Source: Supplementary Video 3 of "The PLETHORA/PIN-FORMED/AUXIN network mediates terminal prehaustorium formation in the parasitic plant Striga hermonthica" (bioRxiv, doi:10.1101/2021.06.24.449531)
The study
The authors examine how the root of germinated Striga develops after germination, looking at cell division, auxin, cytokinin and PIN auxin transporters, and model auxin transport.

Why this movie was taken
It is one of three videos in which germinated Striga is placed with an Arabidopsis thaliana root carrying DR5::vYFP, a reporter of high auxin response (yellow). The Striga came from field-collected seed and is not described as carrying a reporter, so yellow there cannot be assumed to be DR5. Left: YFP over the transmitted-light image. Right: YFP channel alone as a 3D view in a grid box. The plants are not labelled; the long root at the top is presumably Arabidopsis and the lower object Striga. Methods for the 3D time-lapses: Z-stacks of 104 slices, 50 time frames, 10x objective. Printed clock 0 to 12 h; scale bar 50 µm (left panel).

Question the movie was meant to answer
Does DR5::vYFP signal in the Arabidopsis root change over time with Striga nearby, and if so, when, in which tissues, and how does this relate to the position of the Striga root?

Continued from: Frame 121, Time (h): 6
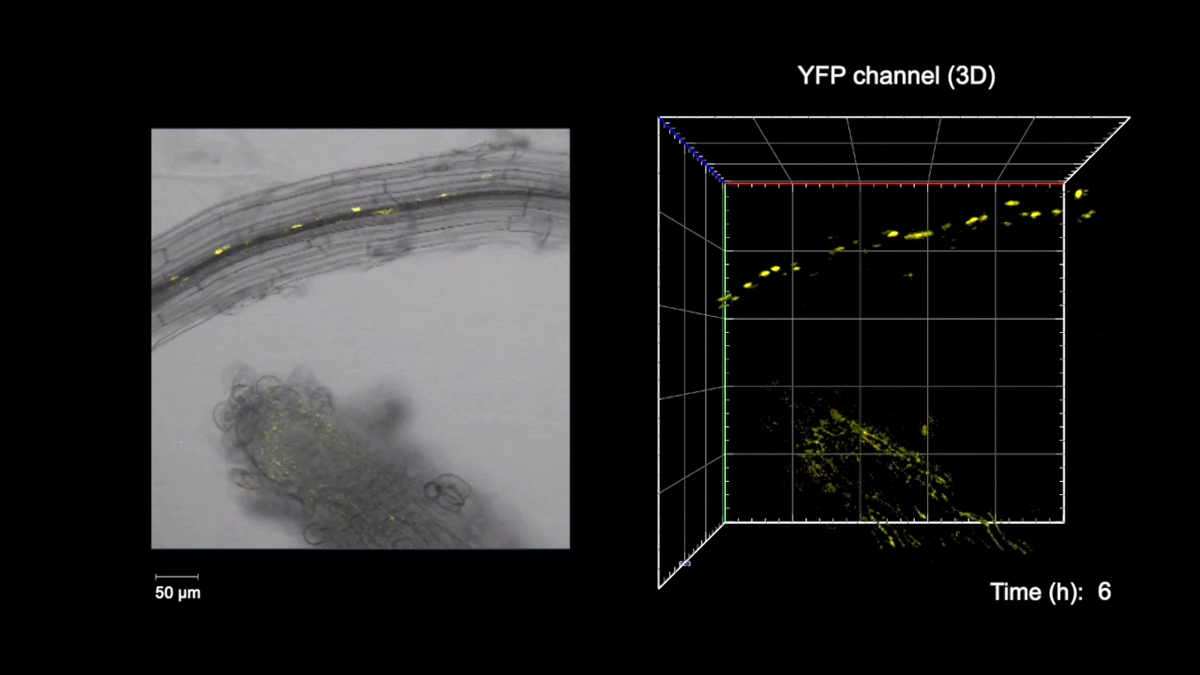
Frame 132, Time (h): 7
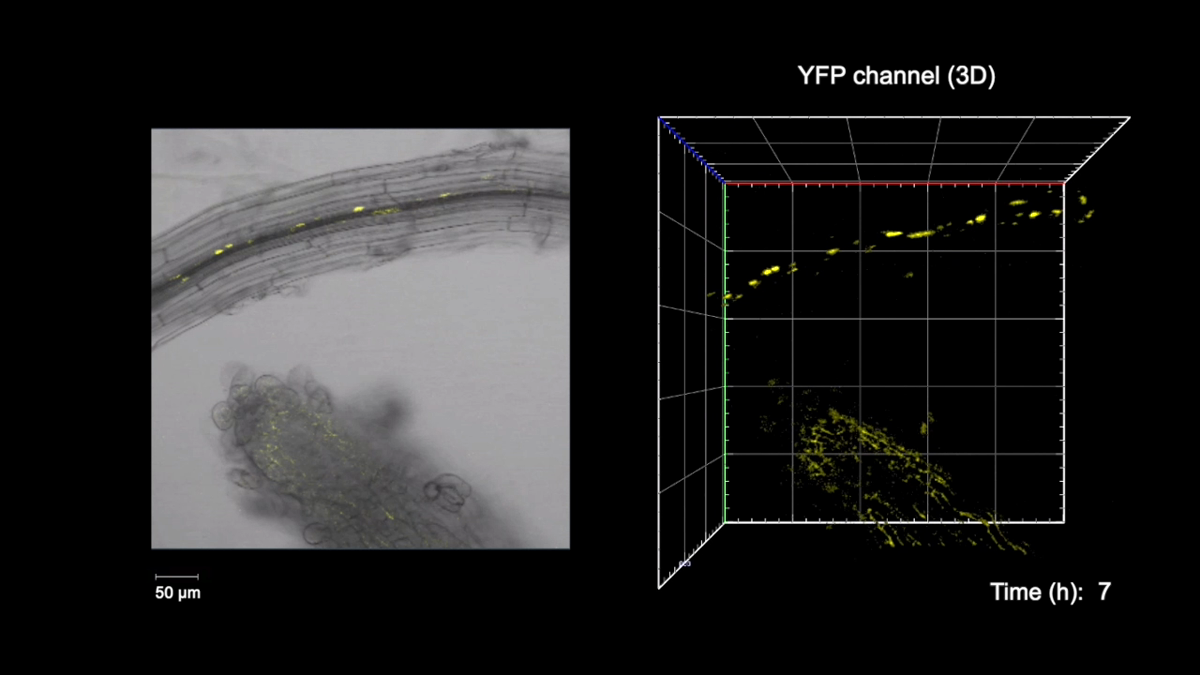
The Arabidopsis root still shows no auxin response directed at the parasite at 7 h: DR5 sources stay along the stele, and the facing cortex and epidermis remain silent apart from the weak off-stele speck. Within the strand, one mid-root source stretches from roughly 14 to 23 µm along the root axis without its neighbours brightening, as a nucleus drawn out in a narrow cell might. Further along, a joined pair separates into a bright and a dim source, while two near the other end of the root close up. At the far end, the bright source abruptly dims and a nearby one also weakens. Stable YFP would rarely be lost that fast, so movement in depth is likelier than falling auxin response.

The presumed Striga advances only 2–3 µm here, but its weak fluorescence keeps rising. It gains about a third in the 3D view, proportionally most around the tip, and sharpens into short lines in the focal plane. Because both views brighten, focus alone does not explain it; autofluorescence is still building, perhaps a little more slowly than before.

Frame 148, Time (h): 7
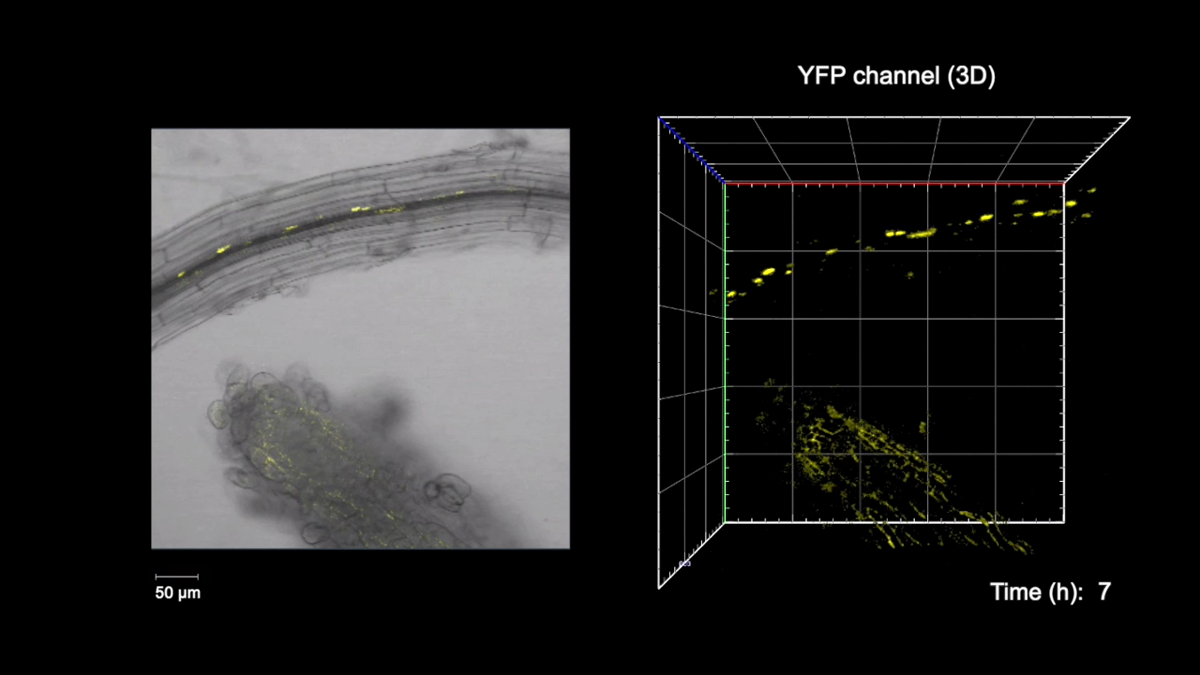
The Arabidopsis root brings back the bright far-end DR5 source that dimmed earlier at 7 h. It reappears quickly near its previous position and then persists, which weakens falling auxin response as the cause of the dimming and supports movement through the imaged volume. Auxin response otherwise stays in the stele, and the cortex and epidermis facing the parasite remain silent apart from the weak off-stele speck.

Mid-root, the source I read as one stretched nucleus now shows as two adjoining spots in both views. Two overlapping nuclei sliding apart is therefore a better reading, though division cannot be excluded. A neighbouring source moves roughly 10–15 µm toward the far end while another slips several micrometres the opposite way past stationary walls, again as migrating nuclei would.

The presumed Striga gains a further fifth or so in fluorescence. The rise is proportionally largest around its tip and smaller farther back, so autofluorescence is building in the youngest tissue as well as along older cell files. The tip cells advance about 5 µm, and the gap to the host remains open.

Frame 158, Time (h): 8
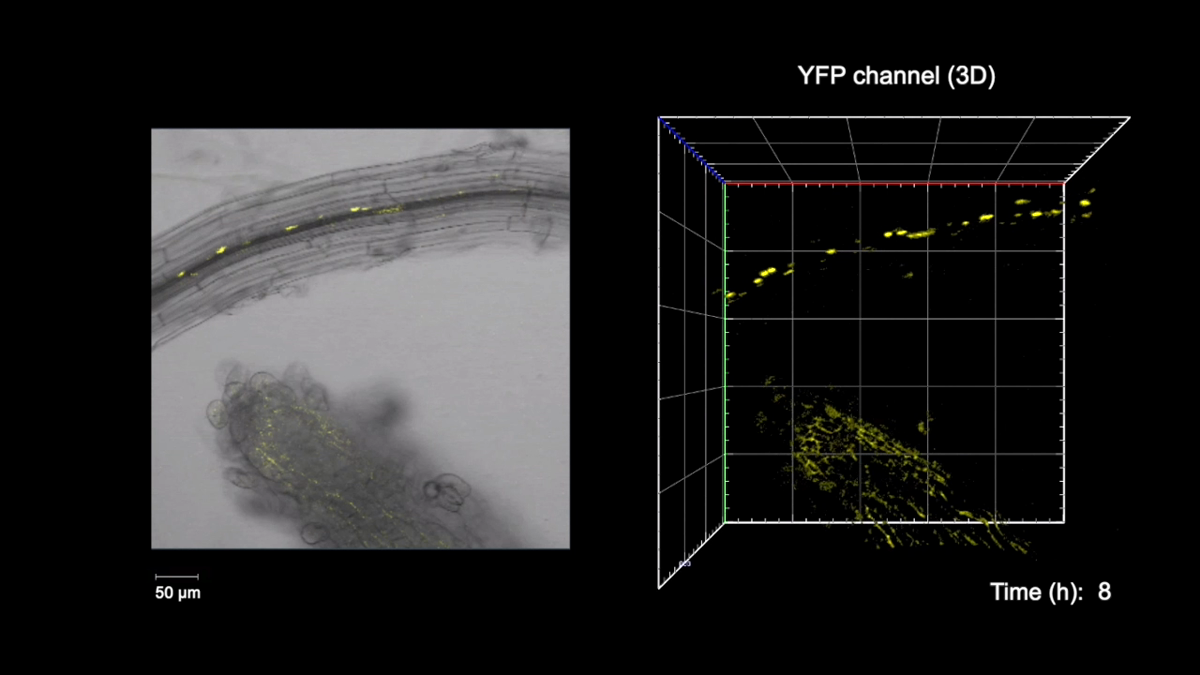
The Arabidopsis root still keeps its DR5 signal inside the stele at 8 h, and the facing cortex and epidermis gain no auxin response. The two adjoining mid-root spots drift slightly further apart, the nearer one approaching the long streak beside it. This suits two separate nuclei sliding in neighbouring cells, though division still cannot be excluded. At the far end, the bright source holds its place at first, then shifts about 15–20 µm along the strand in a quick move. That stop-and-go behaviour fits a transported nucleus better than changing gene expression, but one source dimming as another brightens remains possible. One source fades in the focal plane while staying strong in 3D, so it has probably moved out of focus and does not mark a lost response.

The presumed Striga tip creeps forward by only 1–2 µm, a slower pace than a few hours ago, and the gap stays open. Its weak network strengthens around the tip and along the flanks. This fits a slow, continuing rise in autofluorescence, without any matching change in the host's stelar signal.

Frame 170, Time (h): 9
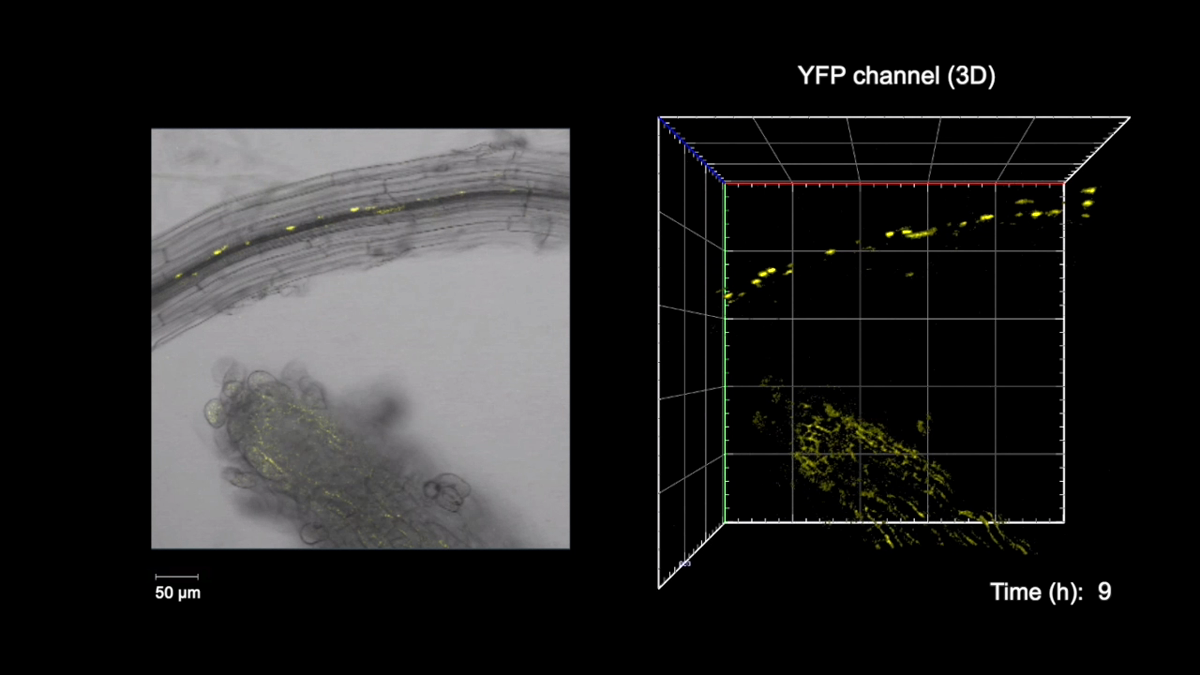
The Arabidopsis root still confines nearly all its auxin response to the stele at 9 h, and the cortex and epidermis facing the parasite gain none. At the far end, a barely visible source beside the bright one strengthens within a few time points and then persists, making a short row of three across the root. It lies on the side away from the presumed Striga. New DR5 expression in one cell is possible, but the quick rise and this region's earlier comings and goings favour a nucleus entering the imaged volume.

Mid-root, the nearer of the two adjoining sources slides about 10 µm and overlaps the long streak, leaving its partner in place. That independent travel further supports separate migrating nuclei, though it cannot rule out an earlier division.

The presumed Striga tip edges about 3 µm forward while the loose pair on its flank stays fixed, so slow lengthening of the tissue between probably continues. Its network holds about level over this interval, with a small gain at the tip only; a little extra speckle on the loose surface cells is too weak to interpret.

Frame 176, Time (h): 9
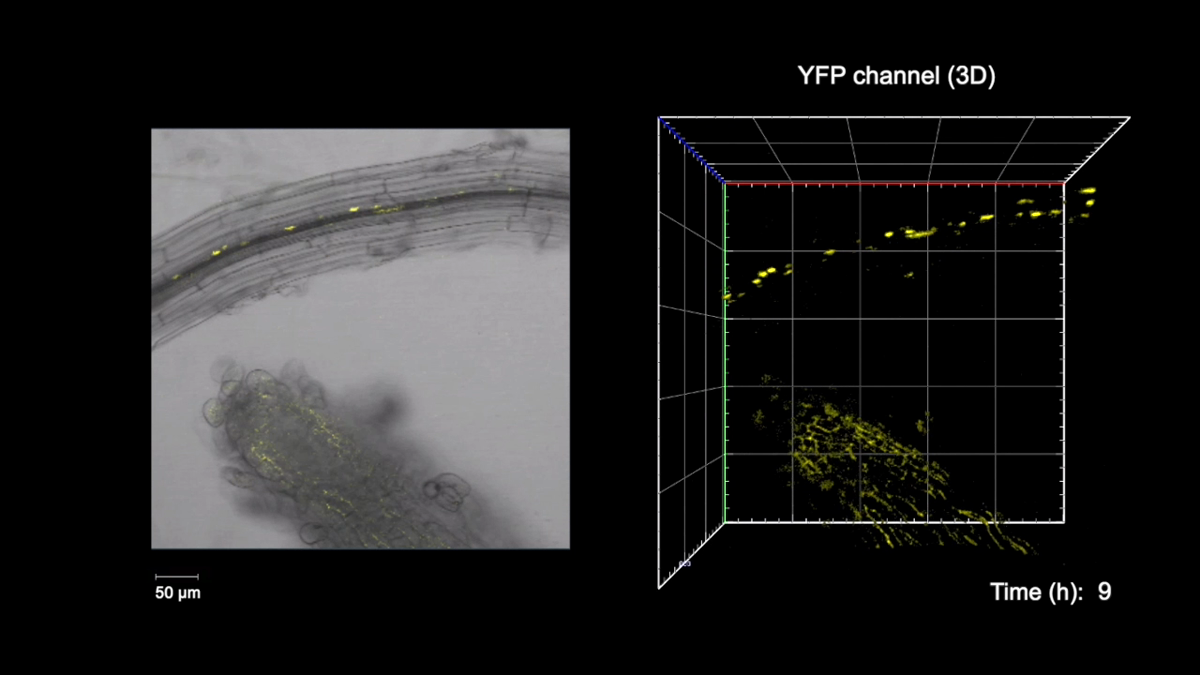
The Arabidopsis root still shows no auxin response toward the parasite late in the 9 h reading: DR5 sources remain along the stele, and the cortex and epidermis facing the Striga stay silent apart from the weak off-stele speck. The row of three at the far end persists, so the source gained there was more than a momentary flicker, though entry of a nucleus into the imaged volume still cannot be told from new expression. Elsewhere, one source shows a small companion on its flank in the focal plane, but the 3D view already held a cluster there, which fits a slight change in depth and gives no sign of division.

The presumed Striga tip advances by 1–2 µm. Its 3D network gains about a tenth, mainly along the tissue just behind the tip, while the signal at the tip and in the focal plane stays level. A change this small is close to the point-to-point fluctuation, so it neither proves a further rise nor shows that autofluorescence has stopped accumulating.

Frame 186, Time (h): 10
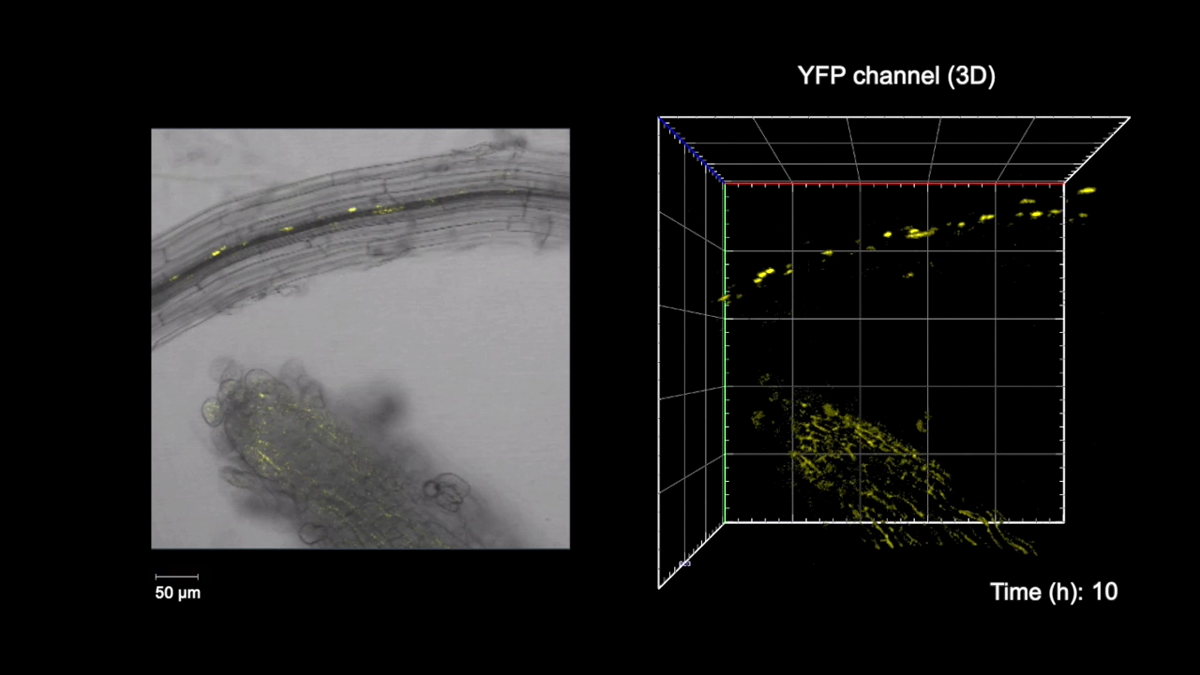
The Arabidopsis root still shows no auxin response directed at the parasite at 10 h: DR5 sources stay along the stele and the facing cortex and epidermis remain essentially silent apart from the off-stele speck. At the far end, the row of three loses its middle member in one abrupt step and does not regain it here, while the outer two persist. Stable YFP is unlikely to be degraded that fast, so the source has probably left the imaged volume or moved to overlap its bright neighbour, which looks slightly longer. That also weakens new expression as the origin of this row. Mid-root, the source overlapping the long streak becomes distinct along one side of it, and others slip by a few micrometres, as nuclei in neighbouring files might.

The presumed Striga tip advances only 1–2 µm, continuing to slow, and the gap stays open. Its network ends this interval as bright as it began, slightly brighter at the tip and slightly dimmer in the focal plane, so autofluorescence is holding level with no evidence of reversal. The off-stele speck on the host flank is brighter than earlier, so weak fluorescence is no longer rising in the parasite alone.

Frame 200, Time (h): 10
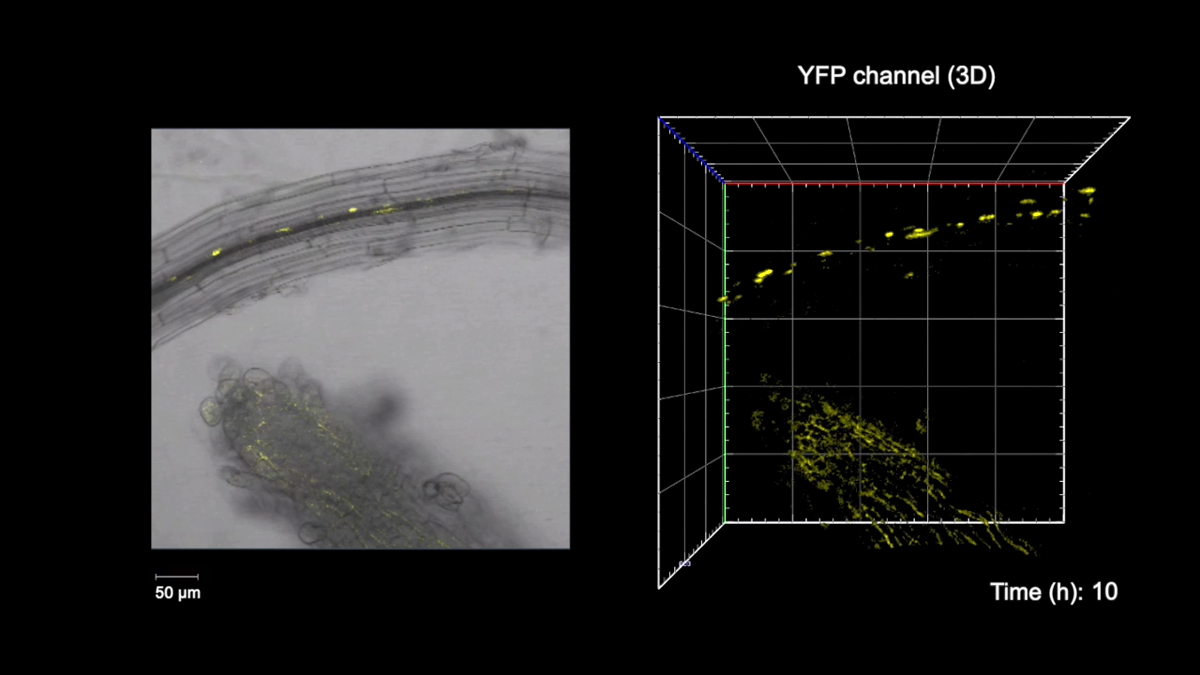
The Arabidopsis root still keeps its DR5 signal along the stele late in the 10 h reading, and the cortex and epidermis facing the parasite gain no clear auxin response. In the stretch nearest the Striga tip, two neighbouring sources close by a few micrometres until they read as one elongated signal. The cell walls hold still and no other source there strengthens, so overlapping nuclei explain this better than a stronger response, even though it lies closest to the parasite. At the far end, a dim source reappears beside the bright one, about where the middle member of the row was lost. I said that loss was not regained; this partial return supports movement in depth, or out from behind a neighbour, over degradation of YFP.

The presumed Striga tip advances about 1–2 µm. Its fluorescence resumes its rise, by about a fifth across the network and slightly more at the tip, with a smaller gain in the focal plane. The autofluorescence is therefore still building, in steps, as the tip's advance slows.

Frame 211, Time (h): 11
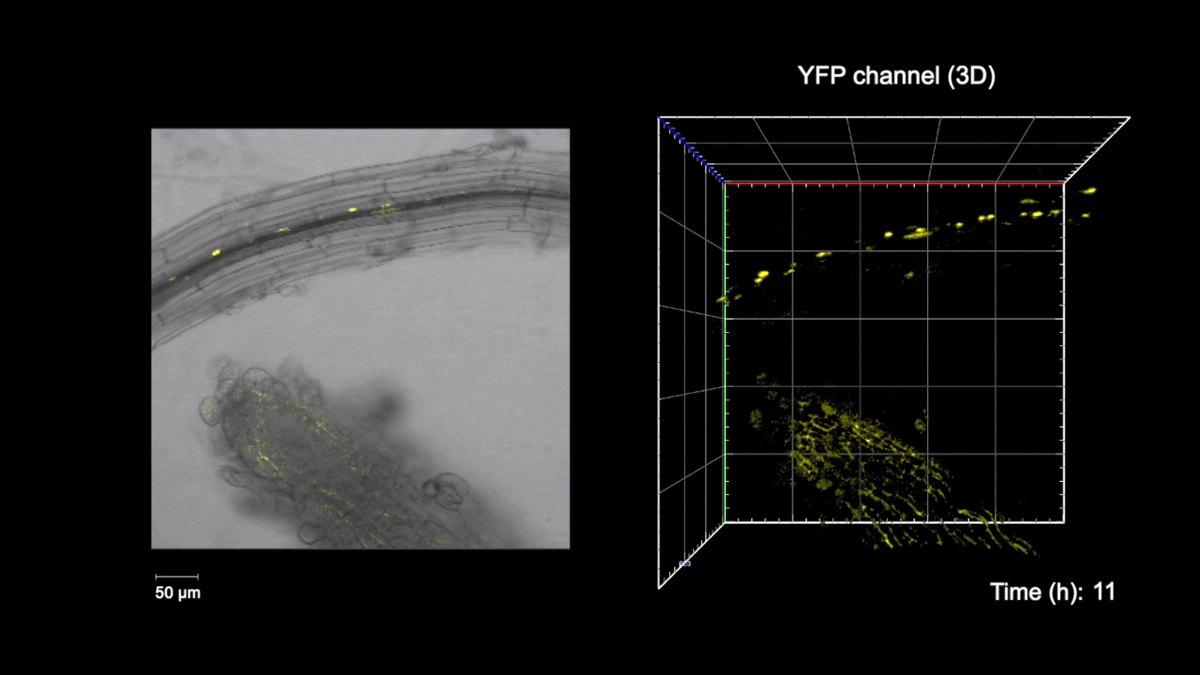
The presumed Striga shows its tissue architecture more clearly at 11 h. Near the tip, its weak fluorescence traces polygonal outlines of cells, while older tissue behind keeps longitudinal lines. This favours autofluorescence from walls or a thin peripheral layer over a diffuse cell-wide signal, and fits short cells near the tip giving way to elongated ones. Overall signal does not rise in this interval. The tip advances only about 1 µm, so growth toward the host has become very slow.

The Arabidopsis root still confines its strong DR5 signal to the stele, but a very faint scatter is now emerging along its outer margin facing the parasite, and the off-stele speck on that side keeps brightening. Both are far weaker than the stelar sources. They rise alongside the Striga's fluorescence, so wall autofluorescence is likelier than a spread of auxin response, although weak reporter signal cannot be excluded. In the stretch nearest the parasite, the elongated source becomes compact without its neighbours strengthening, again suggesting shifting nuclei. Toward the far end, two sources each resolve into adjoining spots, probably overlapping nuclei separating. The dim source that had returned beside the bright one is no longer distinct, so that return was brief.

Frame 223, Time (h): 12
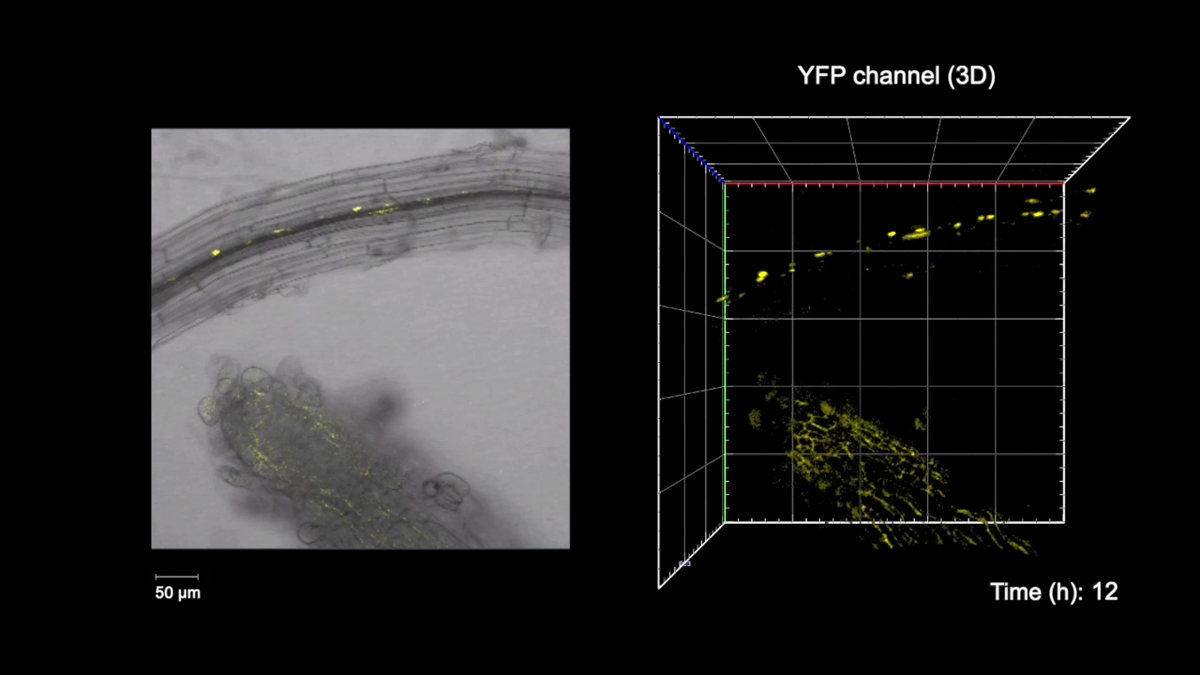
The Arabidopsis root reaches 12 h with its strong auxin response still in the stele. Mid-root, a bright DR5 source slides about 5 µm toward the adjacent streak past stationary walls. At the far end, two sources close up into one elongated signal, and nearest the Striga tip a neighbour draws up against the compact source, without a gain in their combined signal. These changes fit moving nuclei rather than altered hormone response. A faint source on the flank away from the parasite comes into the overlay but was already in 3D, so it is not new expression. The very faint scatter along the margin facing the parasite fluctuates; it remains more likely autofluorescence than DR5.

The presumed Striga tip moves only about 1 µm, its polygonal cell outlines slightly clearer without lasting overall brightening. Its steady approach has narrowed the gap to about 60 µm for sharply focused cells and 40 µm for blurred ones at another depth.

Over these 12 h, the movie shows no strengthening of stelar DR5 linked to the parasite. Without contact, this cannot exclude a later response, sub-threshold auxin changes or other signalling.

